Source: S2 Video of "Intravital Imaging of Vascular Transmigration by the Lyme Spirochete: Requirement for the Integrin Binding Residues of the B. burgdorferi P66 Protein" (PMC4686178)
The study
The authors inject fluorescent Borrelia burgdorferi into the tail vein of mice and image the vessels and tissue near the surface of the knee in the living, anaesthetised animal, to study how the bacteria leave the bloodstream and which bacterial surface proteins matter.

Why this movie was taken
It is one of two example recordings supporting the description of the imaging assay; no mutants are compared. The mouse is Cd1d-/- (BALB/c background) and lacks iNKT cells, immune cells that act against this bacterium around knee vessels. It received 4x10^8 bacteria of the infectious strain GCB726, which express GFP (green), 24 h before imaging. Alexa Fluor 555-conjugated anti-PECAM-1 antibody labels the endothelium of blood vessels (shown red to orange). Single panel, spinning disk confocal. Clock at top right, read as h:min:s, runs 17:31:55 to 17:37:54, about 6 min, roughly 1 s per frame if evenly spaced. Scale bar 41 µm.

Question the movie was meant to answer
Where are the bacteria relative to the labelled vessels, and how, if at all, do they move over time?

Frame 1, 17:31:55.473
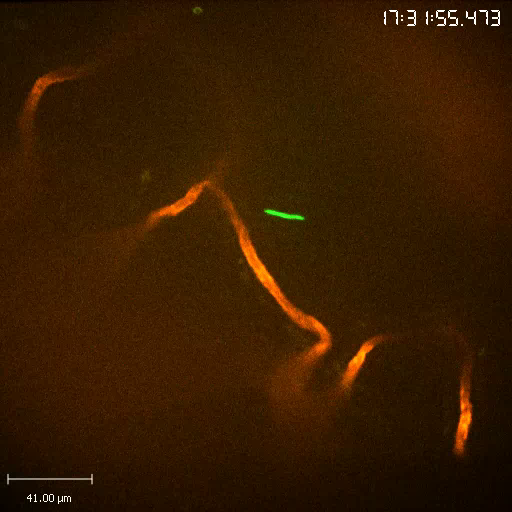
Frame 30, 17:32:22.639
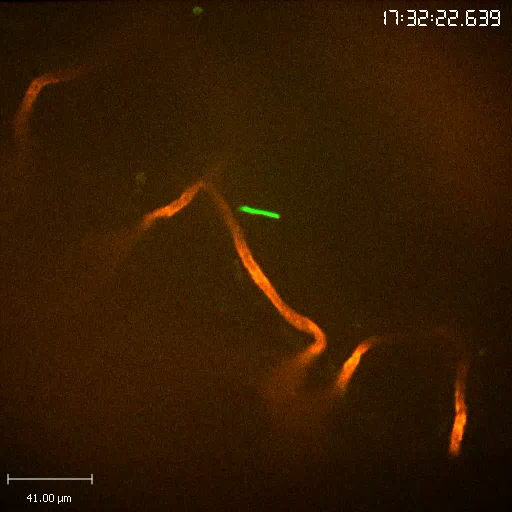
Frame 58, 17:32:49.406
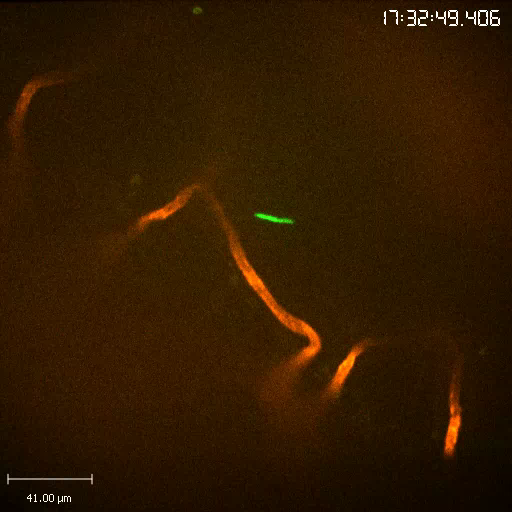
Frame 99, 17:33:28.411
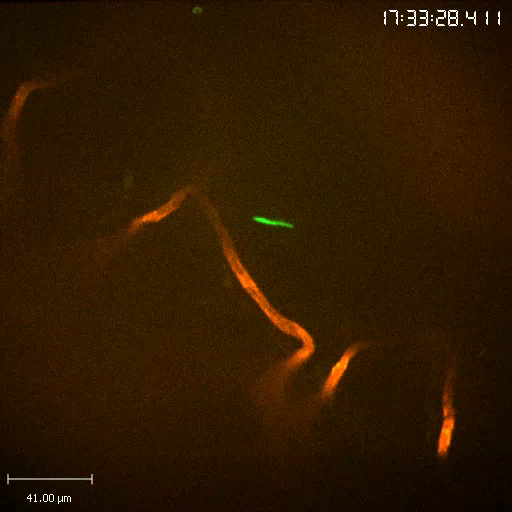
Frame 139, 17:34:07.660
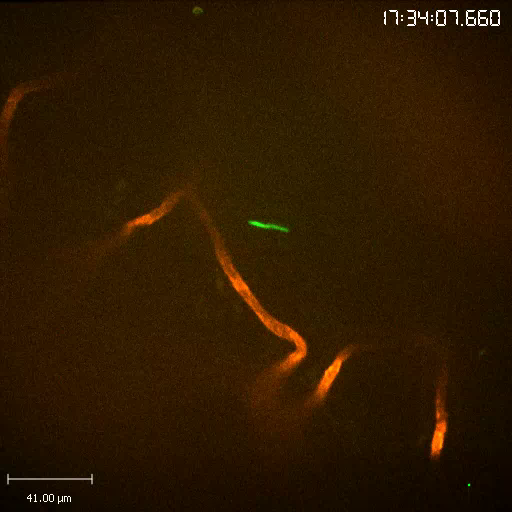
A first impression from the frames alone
The spirochete threads one fixed, slightly bent track that is carried along with the tissue. Frames: the body keeps nearly the same orientation for six minutes. Its small bends and its dimmer stretch stay at fixed places relative to the vessel while the body slides through them. The whole line moves with the roughly 30 µm drift of the vessels. A cell swimming in open fluid would be expected to rotate, wander sideways or fail to follow the drift. Inference: an unlabelled structure holds it, such as a gap between collagen fibres, the sheath of a nerve or capillary, a small lymphatic, or a channel the bacterium opened itself. The background labels nothing that would explain such a track, so what forms it is the main unexplained point.

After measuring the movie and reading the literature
Lyme bacterium retraces one fixed path through tissue
In living mouse tissue one Lyme disease bacterium slid back and forth about sixteen times each way in six minutes along the same slightly crooked line, which moved with the tissue; a second bacterium in the companion movie bent itself along a strongly curved line in the same way, but once took a different branch.

What forms the path cannot be tested: only endothelium is labelled, each movie is one plane, and there are two cells in all.

What is seen: in S2 a single bacterium outside the labelled vessels slides to and fro. The first reader said it threads one fixed, slightly bent track carried with the tissue. That is correct. The capillary drifts about 32 µm. Measured against the capillary apex, the bacterium's centre travels over a 27 µm range along its line but strays sideways by 0.10 µm (sd); without registration the scatter is fifty times larger. Its ends together explore about 46 µm, with sixteen turns each way.

The bends belong to the tissue. Place in the tissue predicts 71% of the midline's lateral variation, place on the body 11%; shuffling drops the in-sample fit from 0.76 to 0.08. Against perfect fixity, the whole track shifts by 0.34 px on average between first and last quarter, though its shape is kept (correlation 0.92 or more). The bends are under 1 µm, and a simpler tangent test in S2 favours the tissue only weakly. The dim stretch holds only in part: brightness depends equally on tissue and body position, and the step grows with time, so focus and tilt are simplest.

S1 gives the clearer case. That bacterium bends from straight to U to S as it slides along a sharply curved path; tissue position predicts local direction to 5 degrees, body position to 35. It also gives an exception. Of five visits to one side, four used one arm and one used another about 5.5 µm away, while the shared trunk moved under 2 px. One far excursion at the opposite end was made only once.

I infer a cell gliding snake-like through narrow ways in dense matrix. A tube such as a small lymphatic could serve for S2; S1 would need it to branch. A point tether, known from platelets, fails because the cell at times lies wholly to one side of the favoured spot and is held sideways along the whole path. Whether the way existed before or was opened by the cell is open.

The paper says only that the cells show to-and-fro motility and stay in the tissue, perhaps by chemotaxis; Figs 2, 3, 4 and 7 show no tracks. The same group reported repeated back-and-forth travel in mouse ear in 2008. Harman 2012 could not be opened. New here is the measured retracing, in two cells, and one fork: a detail of a known behaviour.

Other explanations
1) A single anatomical tube (small lymphatic, nerve or capillary sheath, unlabelled vessel). Fits S2 alone, where one smooth line passes near the capillary. Against in S1: tight turns and a second arm, although a branching tube is not excluded. Not tested by any label; about 20%.
2) A point tether past which the body slides, as on platelets (PMC2237901). For: from frame 51 on, the spot at +8 px is covered in 98.7% of frames. Against: the right end is left of +10 px in frames 27-46 and 85-88, and lateral position is fixed along the whole path. About 5% as sole cause; adhesion could still bias where it dwells.
3) The fixed bends are the cell's own body wave, stationary in the medium because of no slip. Bends are 10-30 px (5-15 µm) apart, longer than the few-µm wave (established knowledge), and S1 turns are far larger. About 3% for the bends; low slip is part of the favoured model.
4) Free swimming in fluid: sideways sd 0.1 µm and constant angle for six minutes argue against; about 1%.
5) Tracking or registration artefact: three vessel patches agree, unregistered scatter is 50 times larger, and the same test detects the S1 departure. About 1%.
Dim stretch: tilt and focus drift is the simplest reading.

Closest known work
Nearest opened: PMC2408724, same group and method, mouse ear: extravascular B. burgdorferi "frequently translated back and forth repetitively over a relatively lengthy distance", up to 4 µm/s. Same behaviour. What is left as new, so far as the passages read show: that the path is the same to within a fraction of body width in tissue coordinates, that bends belong to the tissue, and one fork.
Harman et al. 2012, PMC3286914: could NOT be opened; known through PMC7225975 and PMC5318424 (opened): translocating, wriggling and lunging in dermis and gelatin. It may mention retraced paths.
PMC2237901 (opened): back-and-forth sliding over a platelet in vitro; point contact, not a tissue path.
PMC7434897 (opened): Leptospira with one end in agar reverses more, proposed as trial-and-error search for routes; parallels the fork, different genus, in vitro.
PMC7921401 (opened): adhesins raise Borrelia motility in matrix analogues; no path measurement in the passages read.

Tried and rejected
Fixed walls at the path's ends: rejected, left turning points range from -46 to -8 px and right ones from 31 to 49. Strict point tether: rejected. Dimming as purely tissue-fixed: rejected. Widening or straightening of the way after first entry: first and later lateral positions agree to about 0.2 px, so no sign of it. A strictly unique track in S1: rejected by the second arm. Early S1 frames with body outside the leave-out path (up to 80% at frame 82): almost all (9 of 10 frames) are a single far excursion extending the left end, frames 78-86, visited once and so not a repeat. A return to the old arm at frame 121 is a single frame and is not claimed.

